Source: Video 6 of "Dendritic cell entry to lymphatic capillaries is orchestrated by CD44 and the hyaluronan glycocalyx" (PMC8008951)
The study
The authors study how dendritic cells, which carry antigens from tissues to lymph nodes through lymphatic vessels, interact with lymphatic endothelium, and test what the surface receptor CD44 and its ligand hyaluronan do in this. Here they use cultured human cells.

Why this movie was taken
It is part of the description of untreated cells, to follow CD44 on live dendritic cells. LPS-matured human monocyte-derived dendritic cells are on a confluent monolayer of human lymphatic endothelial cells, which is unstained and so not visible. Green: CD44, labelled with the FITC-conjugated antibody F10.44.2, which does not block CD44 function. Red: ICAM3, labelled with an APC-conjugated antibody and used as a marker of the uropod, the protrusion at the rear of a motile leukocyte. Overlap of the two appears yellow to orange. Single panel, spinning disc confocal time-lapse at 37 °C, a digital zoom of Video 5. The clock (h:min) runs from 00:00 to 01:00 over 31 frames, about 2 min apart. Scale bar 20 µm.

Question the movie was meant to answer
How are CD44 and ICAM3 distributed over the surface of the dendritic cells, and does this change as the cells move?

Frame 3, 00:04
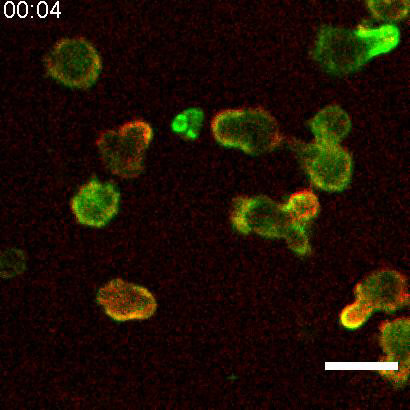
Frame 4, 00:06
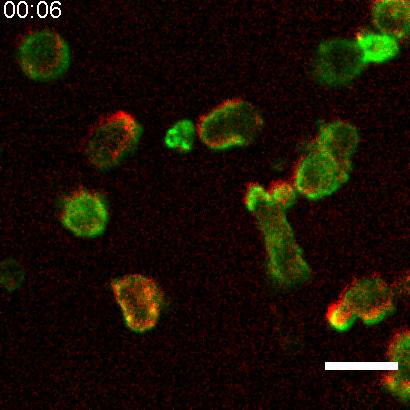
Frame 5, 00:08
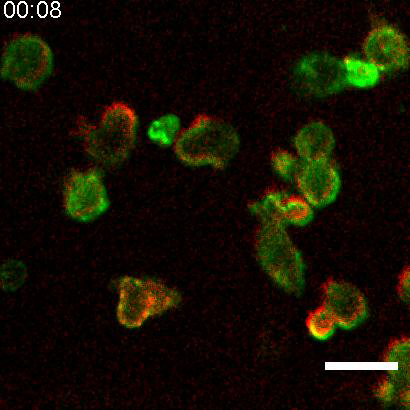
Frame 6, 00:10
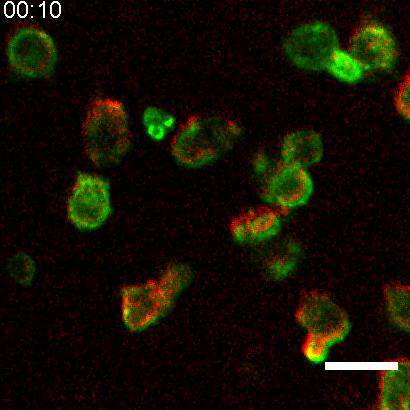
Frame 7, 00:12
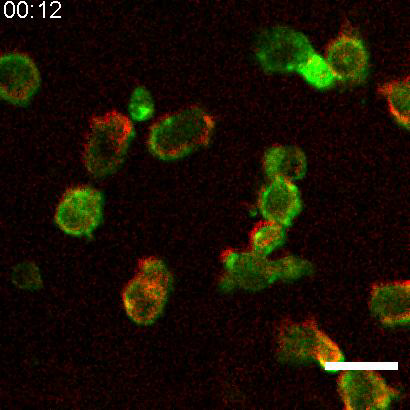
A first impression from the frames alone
A very bright, CD44-dominated pole stays against one neighbour for most of the hour while the body swings around it. Seen: the pole is already bright at 00:00, before clear contact with the round cell, touches it from about 00:08, and stays at that junction through body swings (00:12-00:16, 00:26) and shared displacement (00:36-00:46). Its ICAM3 is weak relative to CD44, unlike most double-positive caps. Inference: it may be an adhesive rear pole that captures another dendritic cell, possibly through CD44 and surface hyaluronan, making homotypic contact a use of the CD44-rich pole besides endothelial attachment. Adhesion itself is not shown.

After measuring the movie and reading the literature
Dendritic cell's bright rear stays against one neighbour
In one pair of cultured immune cells, the CD44-rich end of one cell stays against a round neighbour for at least 52 minutes while both change position, but what holds them together was not tested and no second pair showed the same arrangement.

What holds this pair together was not tested: there is no perturbation of contacts between dendritic cells, no hyaluronan or integrin label, no z-stack and no force test. What can be said is about one pair.

In Video 6 the very bright CD44 pole of one dendritic cell nears a round neighbour in the first frames, appears to touch it by 00:06-00:08, and stays against it. Video 5, the parent field of the same recording, shows both cells to the end, at least 52 minutes. Contact is judged by eye. A line-profile measure failed its control, giving a higher value in frame 1, before clear contact, than in late contact frames.

The body mostly moves away from the pole, so the pole is probably its rear: 26 of 27 overlapping windows have that sign, though only 14 are strongly aligned. After subtracting median field drift, the pole moved about 36 um, the body about 40 and the neighbour about 28. The body went mainly up and the neighbour mainly left while swinging behind it. They stay together while reorienting, which suggests adhesion, but I cannot claim that one tows the other.

ICAM3 is low relative to the brilliant CD44, below the typical bright spot, but within the spread of strongly green spots, and enriched over this cell's own body, roughly tenfold on a very dim base. The pole fits the CD44/ICAM3 uropod that the paper describes.

Evidence on a special role for CD44 is mixed. Three hand-picked lasting pairs in Video 5, this one included, each contain a CD44-bright cell, but only 1 of 3 joins by a rear pole, and 0 of 2 followed ICAM3-positive caps held a neighbour. The pole was bright before contact and its CD44 does not gather at the junction. One mouse doublet in the CD44-null colour lasts over an hour in Video 7, though one cell may be dying. No base rate of contacts was counted, and the antibody-blocking movies are too sparse and blurred to test pairing.

The source paper assigns the CD44-rich uropod to attachment on endothelium; I found no passage on dendritic cells holding each other. Uropod ICAMs that promote leukocyte contacts are known, and CD18-dependent clustering of monocyte-derived dendritic cells is known. What remains is one live example combining the two settings.

Next test: pair lifetime with anti-CD18 against hyaluronidase, scoring rear-pole contacts separately and blind.

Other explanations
1) CD44-hyaluronan bond. For: brightest CD44 lies at the contact; 3 of 3 picked lasting pairs include a CD44-bright cell (selection not blind). Against: pole bright before contact; CD44 fills the pole and does not gather at the junction; 0 of 2 caps held a neighbour; 1 doublet in the CD44-null colour lasts over 1 h (a different species' cells, one perhaps dying). About 12-15%.
2) Both cells on the same endothelial patch, or carried together, unbonded. For: endothelium invisible, real field drift, divergent net directions. Against: 28-40 um beyond median drift, though local drift may differ. About 20%.
3) Overlap in projection. No z-stack. Against: outlines sharp in one plane for the hour. About 5%.
4) Division or engulfment. Against: cells approach and differ in label; no engulfment seen. Under 5%.
5) Antibodies capping receptors or gluing cells. Fig 3E shows F10.44.2 leaves migration unchanged; DC-DC contact untested. About 10%.
(Shares overlap.)

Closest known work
Nearest opened: PMC10886500, a review stating that ICAMs polarised at uropods facilitate intercellular contacts, including bystander leukocyte recruitment, citing del Pozo 1997 (original not opened). Same: uropod holds another leukocyte. Differs: T-cell and NK examples.
PMC6783514 (opened): human monocyte-derived DCs form homotypic clusters, also with LPS, reduced by anti-CD18. Same cell type; no uropod or CD44 mapping.
PMC8008951 (source, opened): same CD44/ICAM3 rear pole, on endothelium.
PMC7073024 (opened): ERM proteins bind CD44 and ICAMs.
PMC12881594 (not opened; abstract opening): hyaluronan-CD44 clustering of breast tumour cells.
Left as new: one live example of a CD44-rich uropod staying on another mature DC.

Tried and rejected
First pole tracker latched on to other cells (a check pole rows); redone with seeded positions and overlay. Line-profile gap measure rejected: it did not separate frame 1 from contact frames. Towing as a shown fact withdrawn: net directions differ. Field drift subtracted. Saturation, repeated frames and misregistration checked. 'ICAM3-poor outlier' rejected. Videos 3 and 4 cannot test pairing: sparse, blurred; early DC clumps are present with IM7. A duller green pair in Video 6 was followed as control, but defocus breaks it after about frame 11.

